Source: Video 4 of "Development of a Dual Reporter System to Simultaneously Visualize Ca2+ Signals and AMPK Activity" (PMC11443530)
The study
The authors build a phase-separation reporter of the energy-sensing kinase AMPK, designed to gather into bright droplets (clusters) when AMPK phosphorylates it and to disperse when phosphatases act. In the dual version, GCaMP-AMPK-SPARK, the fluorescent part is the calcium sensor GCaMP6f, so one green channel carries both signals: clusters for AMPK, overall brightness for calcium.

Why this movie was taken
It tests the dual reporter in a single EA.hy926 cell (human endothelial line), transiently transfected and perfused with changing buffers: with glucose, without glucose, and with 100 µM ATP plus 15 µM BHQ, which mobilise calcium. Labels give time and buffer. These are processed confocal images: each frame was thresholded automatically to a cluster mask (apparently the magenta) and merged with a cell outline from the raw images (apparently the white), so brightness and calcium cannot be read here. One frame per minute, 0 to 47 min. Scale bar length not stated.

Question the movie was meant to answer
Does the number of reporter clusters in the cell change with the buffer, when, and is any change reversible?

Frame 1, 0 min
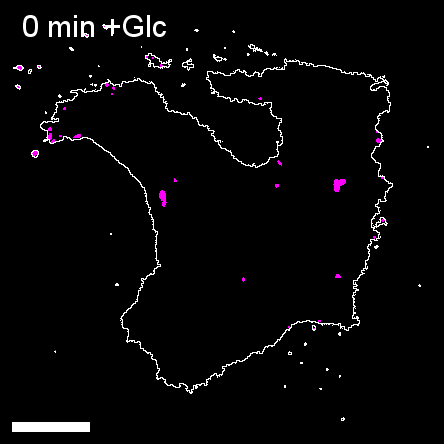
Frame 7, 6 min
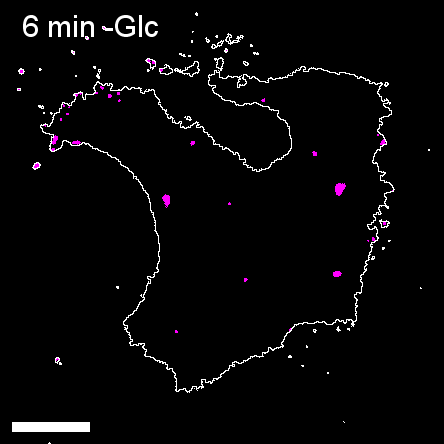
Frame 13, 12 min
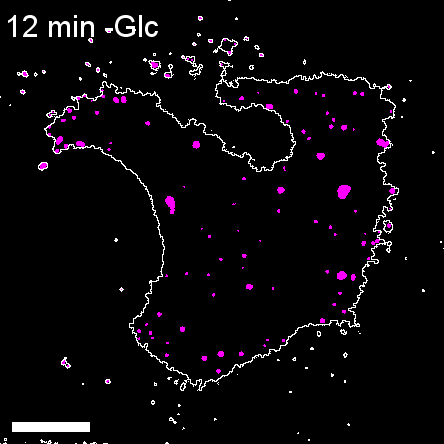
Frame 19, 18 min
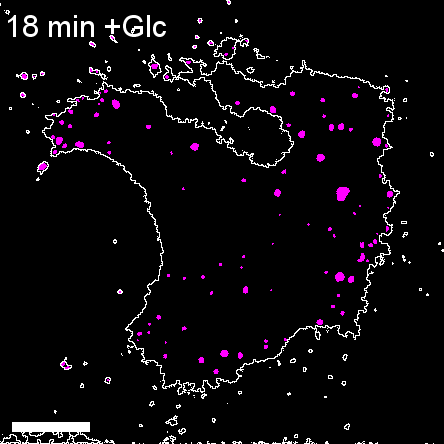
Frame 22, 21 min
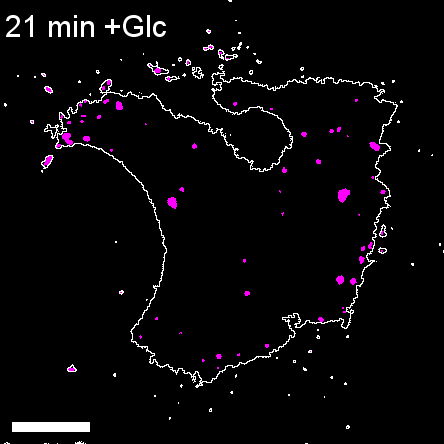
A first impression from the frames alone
Faint spots at 2-6 min mark where several of the largest glucose-free droplets appear. Nearly every isolated interior dot at 4-6 min (arm base, notch edge, right of the notch, centre, lower centre, lower left) coincides with one of the more prominent droplets at 8 min. Some, such as the one right of the notch, are absent at 0-2 min. My notes treated these dots as flicker and called the onset abrupt at 7 min. The match suggests that seeds form earlier, perhaps before AMPK activity lets reporter condense across the cell, so the real response lag may be shorter than about five minutes. Alternatively, these are old dim bodies that cross the mask threshold first.

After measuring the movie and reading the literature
Most early dots were already there
In one cell, six faint dots do mark where prominent droplets appear at 8 minutes, but four of the six were already visible before glucose was removed, and most new droplet sites stay dark until about 7 minutes.

Do faint dots at 2-6 min mark droplet seeds formed after glucose removal, making the reporter's true lag shorter? What could not be tested comes first: there is one cell, one optical plane, no z-stack, and no phospho-null dual reporter, so the cause of the dots stays inferred.

The coincidence is real. Away from the drifting arm, 13 of 14 dot detections at 4-5 min fall within about 4 px of an 8-min cluster, against 5.8% for random points; in the arm only 6 of 9 do. The droplets concerned rank 1-6, 11 and 12 of 61 by area. But dots at 0-1 min, still in glucose, match too: 10 of 11. Supporting Video 5 is the intensity recording of this same cell, registered to the mask movie, and shows the dots as real objects.

It also shows that four of the six named dots are visible at 0 or 1 min, before glucose removal. The lower-centre body reads 1229 at 0 min and 1296 at 5 min, then 3164 and 4217 at 7 and 8 min. The exceptions matter. Lower left rises from 505 to 1335 by 6 min; right of the notch and centre rise from 4 min. The latter two may be moving in z, since one sharpens from a diffuse blob and the other disappears and returns, but this is inference. Among the 17 strongest 8-min droplets away from the arm, 9 had baseline signal and 8 did not, so old bodies explain about half of them.

For the lag, 41 of 45 initially empty sites stay below the random-site threshold through 6 min; 22 exceed it at 7 min and all at 8. Their median is 2.1-3.2 to 6 min, then 7.2 and 37.7. Their mean does creep up from 3 min, and the pooled comparison with random sites is significant from 3 min, so early condensation at a few sites remains possible. Cytosolic brightness also climbs until 7 min, and mask scaling is set frame by frame. Bright off-cell specks hardly change at the step, though some others rise.

In Videos 1-3, few later droplets sit near puncta seen just before the rise (7 of 42, 4 of 58, 5 of 64), although 6 of 14, 4 of 9 and 4 of 6 of those puncta had a later neighbour; chance was not measured.

Figure 3B shows the non-zero baseline and late step; the text reports resting droplets and undetectable small clusters. Clusters preceding condensates are known in living cells. In this cell, the onset is late for most sites, and most of the named early dots are older bodies.

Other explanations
1. Some dots are genuine early condensation at 2-6 min: about 20%, as a minority component. For: 4 of 45 empty sites are above threshold at 4-6 min; the x>150 mean rises 2.1, 3.3, 4.5, 5.4, 6.1 from 2 to 6 min; over all 57 sites new-site contrast exceeds random from 3 min (p about 5e-6 at 3 min, 1e-8 at 6 min; a check, arm sites include mis-tracking); lower left, right of notch and centre rise before 7 min. Against: 41 of 45 stay below threshold to 6 min; right of notch sharpens from a diffuse blob and centre vanishes and returns, as movement in z would give. Bias: sites were chosen for being bright at 8 min, and random sites placed >9 px away.
2. Rising cytosolic signal (calcium or focus) lifts dim bodies over the mask threshold: likely contributor at 4-7 min. Box cytosol 18.7 to 25.1 units by 7 min, then falls. It does not explain a doubling of droplets. Bright off-cell specks change little (4632 5186 5279; 689 717 701 at 6-8 min), but some rise (1039 to 1594; 225 to 764; one gradually, 495 to 1691 over 0-8 min), perhaps cell processes.
3. Mask flicker: rejected as the source of the dots, which exist in intensity data. Per-frame mask scaling still affects which ones show.

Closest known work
PMC10427612 (opened, passages; nearest): NELF clusters tracked in living HeLa cells before condensation. Same: small clusters precede condensates. Differs: nuclear protein, molecule counting, size threshold for growth.
PMC11443530 (source, opened): resting droplets and poor detection of small clusters; no site tracking.
PMC12632607 (opened, passages): PINK1-SPARK puncta form over 120 min after CCCP; no seed tracking in passages read.
PMC13392045 (opened, passages): phytochrome B photobodies form at defined nuclear seeding sites; plant, nuclear.
PMC13554387 (abstract only): stress-granule nucleation seeds.
Left as new: only the site-by-site match in one cell of this reporter, which is of low weight.

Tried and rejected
First colour-table inversion was spoiled by label-text colours, discarded. Automatic backward tracking fails in the fast-moving arm, so strict tallies use x>150. First puncta counts in other movies used too low a threshold and were redone. Flicker: rejected. Seeded sites ending brighter than new sites: not supported across all spots (median 48 vs 39 at 8 min, p=0.2). My earlier wording that most seeds stay flat was too strong: three of six rise before 7 min.

